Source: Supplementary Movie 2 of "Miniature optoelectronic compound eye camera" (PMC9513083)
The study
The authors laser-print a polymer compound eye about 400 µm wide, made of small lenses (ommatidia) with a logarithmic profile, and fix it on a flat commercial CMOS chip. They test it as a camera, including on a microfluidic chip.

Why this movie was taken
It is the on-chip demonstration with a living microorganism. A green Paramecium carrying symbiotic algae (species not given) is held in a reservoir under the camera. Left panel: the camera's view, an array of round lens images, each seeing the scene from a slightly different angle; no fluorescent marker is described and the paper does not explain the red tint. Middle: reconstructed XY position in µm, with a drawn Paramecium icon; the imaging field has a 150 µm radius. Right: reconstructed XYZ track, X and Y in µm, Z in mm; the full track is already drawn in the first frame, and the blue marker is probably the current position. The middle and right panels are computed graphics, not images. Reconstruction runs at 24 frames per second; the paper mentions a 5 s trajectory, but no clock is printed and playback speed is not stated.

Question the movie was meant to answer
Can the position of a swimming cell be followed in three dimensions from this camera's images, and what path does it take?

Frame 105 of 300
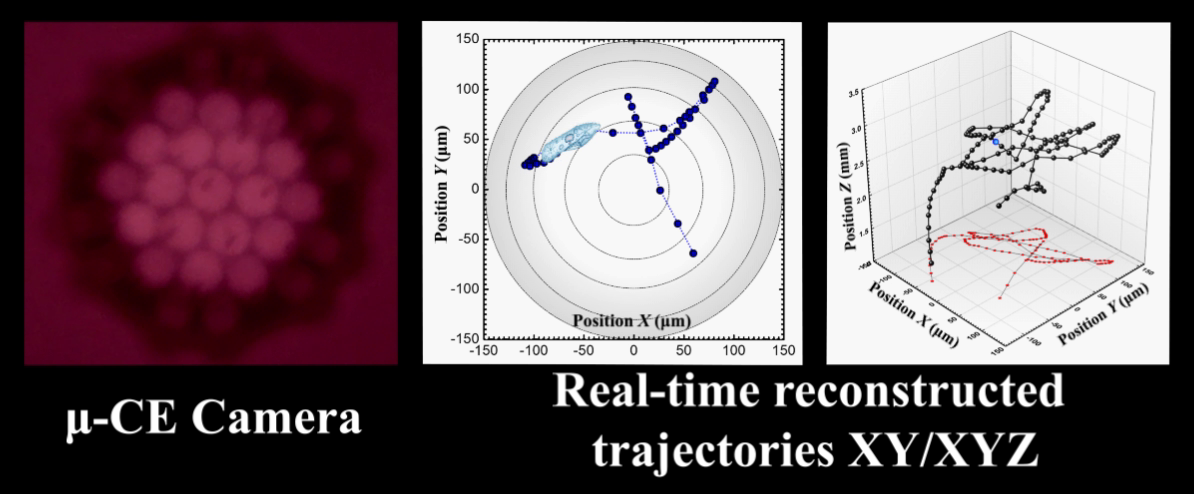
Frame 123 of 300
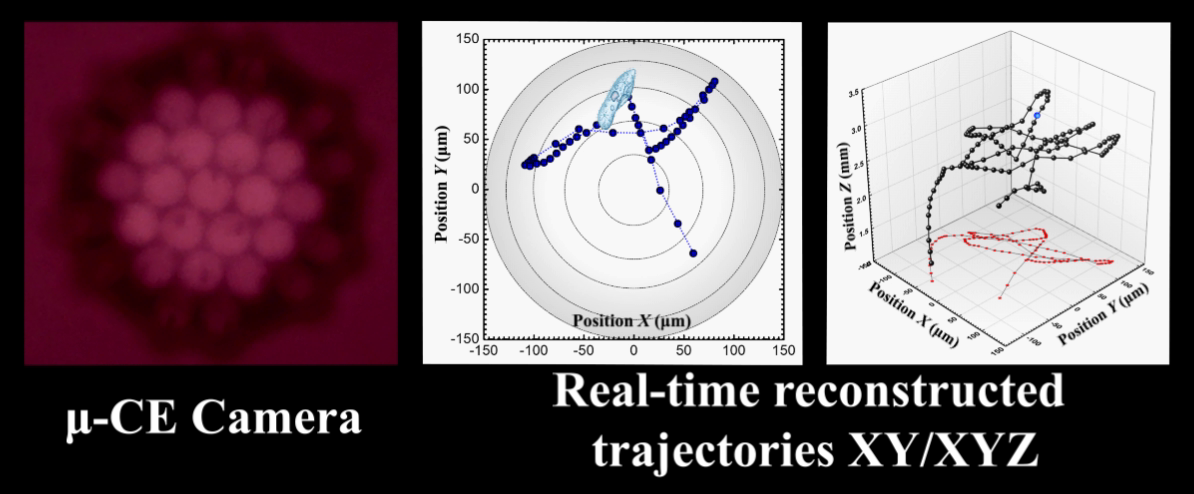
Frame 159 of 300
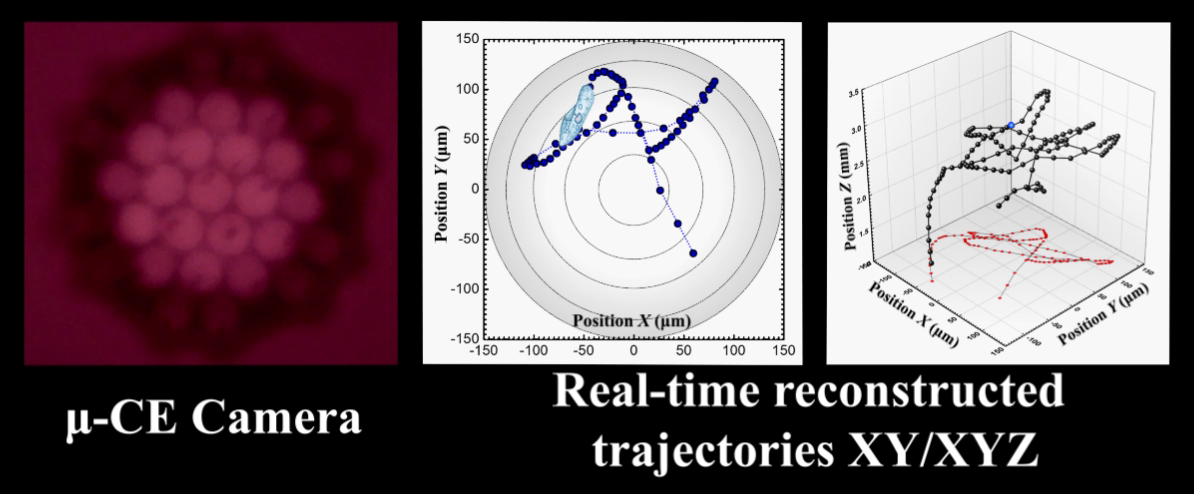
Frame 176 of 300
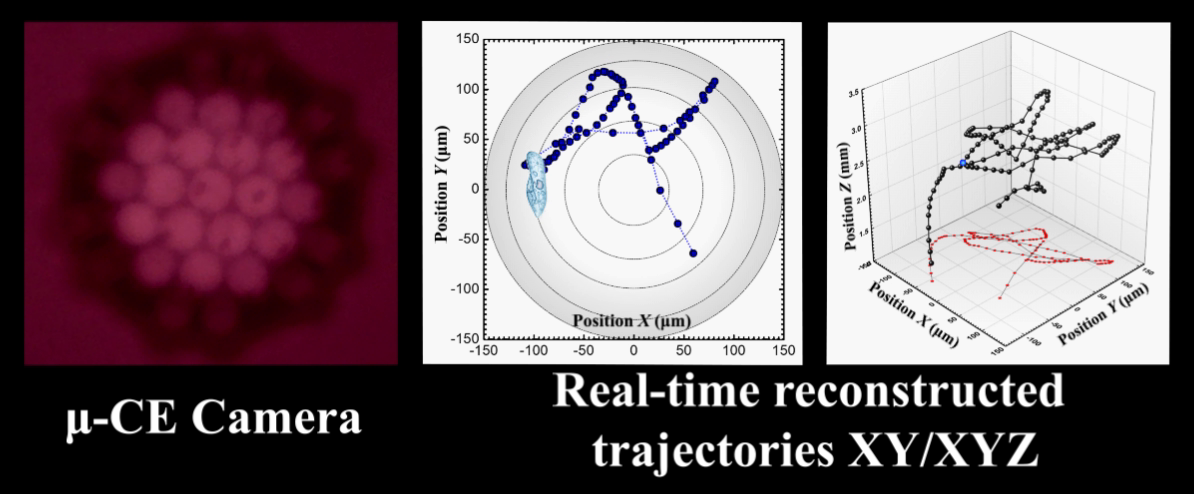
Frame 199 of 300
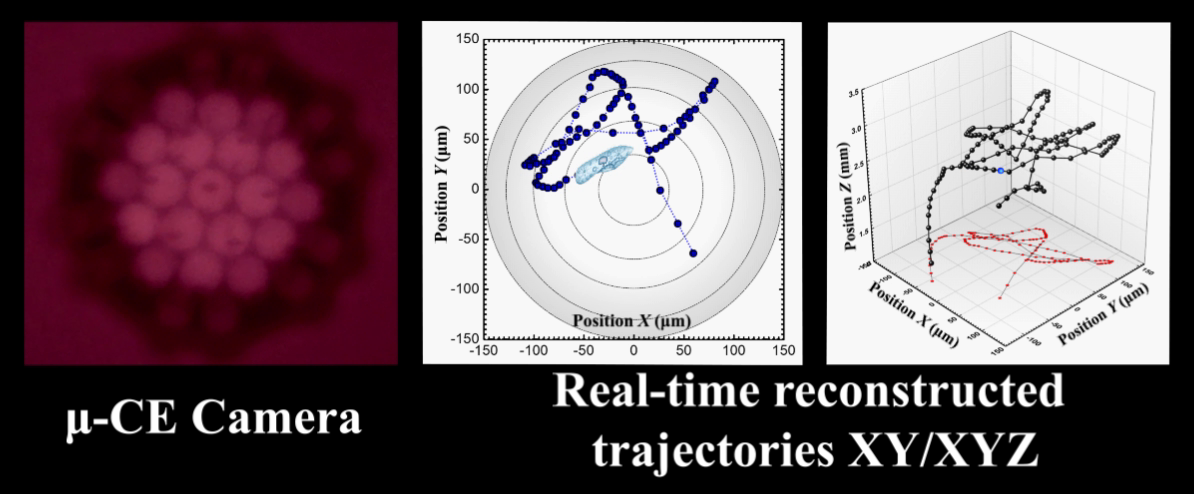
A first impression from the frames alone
Turns come at nearly equal intervals although the runs between them differ about twofold in length. Seen: the notes time the turns near frames 16, 50, 86, 135, 183, 230 and 277. The gaps are 34, 36, 49, 48, 47 and 47 frames, so the last four are nearly equal (about 0.8 s if the movie lasts 5 s). The straight-line distances between these turn sites range from about 120 to 275 µm, and the turns include both backing up and pivoting in place. Established: spontaneous avoiding reactions in Paramecium are usually irregular, and the cell rolls about its axis as it swims. Inference: equal duration with unequal distance fits an internal clock better than a wall or light edge, where a longer path should take longer unless speed compensates. The clock could be a rhythmic membrane depolarization, or a turn tied to one phase of the body roll. Only four similar gaps were seen, in one cell, and the turn times are uncertain by several frames.

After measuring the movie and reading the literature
A trapped Paramecium turned about every 0.8 seconds
In a five-second record of one Paramecium trapped under a tiny camera, four of the six gaps between its main turns were nearly equal, about 0.8 seconds, although the runs differed about twofold in length, but the two earlier gaps were shorter and the cause could not be tested.

The movie follows one green Paramecium held under a compound-eye camera. The first reader saw its later turns come at equal intervals although the runs between them differed in length, and suggested an internal clock. The tests that would show a clock (voltage, roll phase, long records, visible walls) cannot be run on this movie.

The timing is real but narrow. I re-tracked the dark cell from its images in 19 lenses, ignoring the drawn icon; this reproduced the published path closely. It slows at frames 86, 132, 182, 228 and 276, giving gaps of 46, 50, 46 and 48 frames, about 0.8 s each by the paper's own time labels. The swing of the body axis gives 52, 46, 50 and 44. The runs differ 2.2-fold in plotted XY, 1.8-fold in raw pixels.

Against it, the two earlier gaps are 34 and 36 frames, so only four of six are alike. Of 21 re-timings with different tracks and smoothing, 14 keep the regularity; the 7 with little smoothing find an extra slow-down at frame 238 or 249 that breaks it. Another lies near frames 24-32. Four gaps were also picked after the fact. Random turning with a dead time rarely gives such evenness (p about 0.002), but run times that vary 15-25% for any reason give it in 2-7% of records.

Does it favour a clock? In the four regular gaps duration is unrelated to length, which argues against a fixed wall reached at constant speed. Speed rises with run length, but that follows from equal durations and decides nothing. Turns tend to lie towards the edge of the field (p = 0.008), yet any back-and-forth path turns at its extremes, and the sites do not share one radius.

Each of the seven main turns has slowing first and fastest body rotation 0.1-0.2 s later, uncertain in two. This resembles the avoiding reaction. The rate, about 1.4 per second, is about seven times published spontaneous rates in another species, so I favour triggering by confinement or light, an inference. The last four turns share a sense of rotation; all seven do not. Roll could not be resolved.

The plotted depth changes more than twofold while the cell's image size does not, though calibration implies it should, so depth is unsafe for run lengths.

The paper plots the path without analysing turns. The nearest study finds exponential intervals in pooled P. caudatum; a short even stretch in one cell does not contradict it.

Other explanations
1. Chance plus picking four gaps afterwards (about 0.2). For: p = 0.02-0.07 if run times vary 15-25% for any reason; light smoothing adds extra slow-downs. Against: p about 0.002 for random turns with a dead time.
2. Internal clock or rhythmic depolarisation (about 0.12). For: last four gaps 46-50 frames, with no dependence on run length. Against: gaps of 34 and 36 before; pooled P. caudatum intervals are exponential. Test needed: voltage or long records; not possible here.
3. Turns locked to body roll (about 0.1). For: P. tetraurelia roll is 1.02 ± 0.27 s per turn; net axis change is same-signed in the last four turns (-130 to -179 degrees). Against: across all seven it is +62, -169, -44, -179, -150, -153, -130, so not one handedness (axis known only modulo 180 degrees, and the -169 value spans foreshortening). A search for roll in body width, length and darkness gave no separate roll signal; the weak length peak at 1.20 Hz is the turning rate itself. The cell is only about 15 by 11 px and I had no positive control, so this null is weak.
4. Projection of out-of-plane looping (small). For: body length falls from 16 to about 11 px near frames 57 and 91. Against: it stays 15-17 px at 132, 182, 228 and about 15 at 276.
5. Tracking, splicing or resampling artefact: rejected as the source of the main turns, which are in the raw lens images; repeated frames follow a 30-to-60 resampling pattern.

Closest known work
Nearest: PMC11146437 (opened). Inter-turn intervals of P. caudatum, 250 videos of 2-3 min, exponential. Same quantity; differs in species, pooling of cells, hand timing, turns of 90 degrees or more, cells on slides. What is left as new: only that one confined cell gave four near-equal gaps in a row, which a pooled exponential does not exclude.
PMC4541324 (opened in part): Paramecium in thin films meanders with frequent turns from wall collisions. Nearest for a confined, constantly turning cell; interval regularity not in passages read.
PMC9946239 (opened in part): avoiding reaction is backing then turning; spontaneous rate about 0.2 Hz; roll 1.02 ± 0.27 s.
PMC10206458 (opened in part): spontaneous avoiding 0.165 Hz, about fourfold higher at obstacles.
PMC4052044 (opened in part): repeated bump-and-back cycles in a dead-ended capillary, with far longer backing periods (2-15 s).
PMC12924076 (opened in part): P. bursaria tracked over days; cites light decrease triggering avoidance; no turn intervals in passages read.
PMC8208649 (searched for rhythm terms): one unrelated match.
PMC9683786 (not opened, seen in search): algae in droplets, method only.

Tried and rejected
Splicing or playback artefact: rejected, update pattern and Fig. 5f times agree. Drawn icon as sole evidence: replaced by raw lens tracking. Fixed-threshold direction-change detection: unstable. One smoothing only: replaced by 21 timings, 14 regular and 7 not. Speed rising with run length as evidence against a clock: withdrawn, it follows arithmetically from equal durations. One handedness for all turns: not borne out. Plotted Z for run length: not trusted. One circular boundary: radii 91-167 µm. Pure projection: body stays long at most turns. Roll from width, length and darkness: no usable signal.

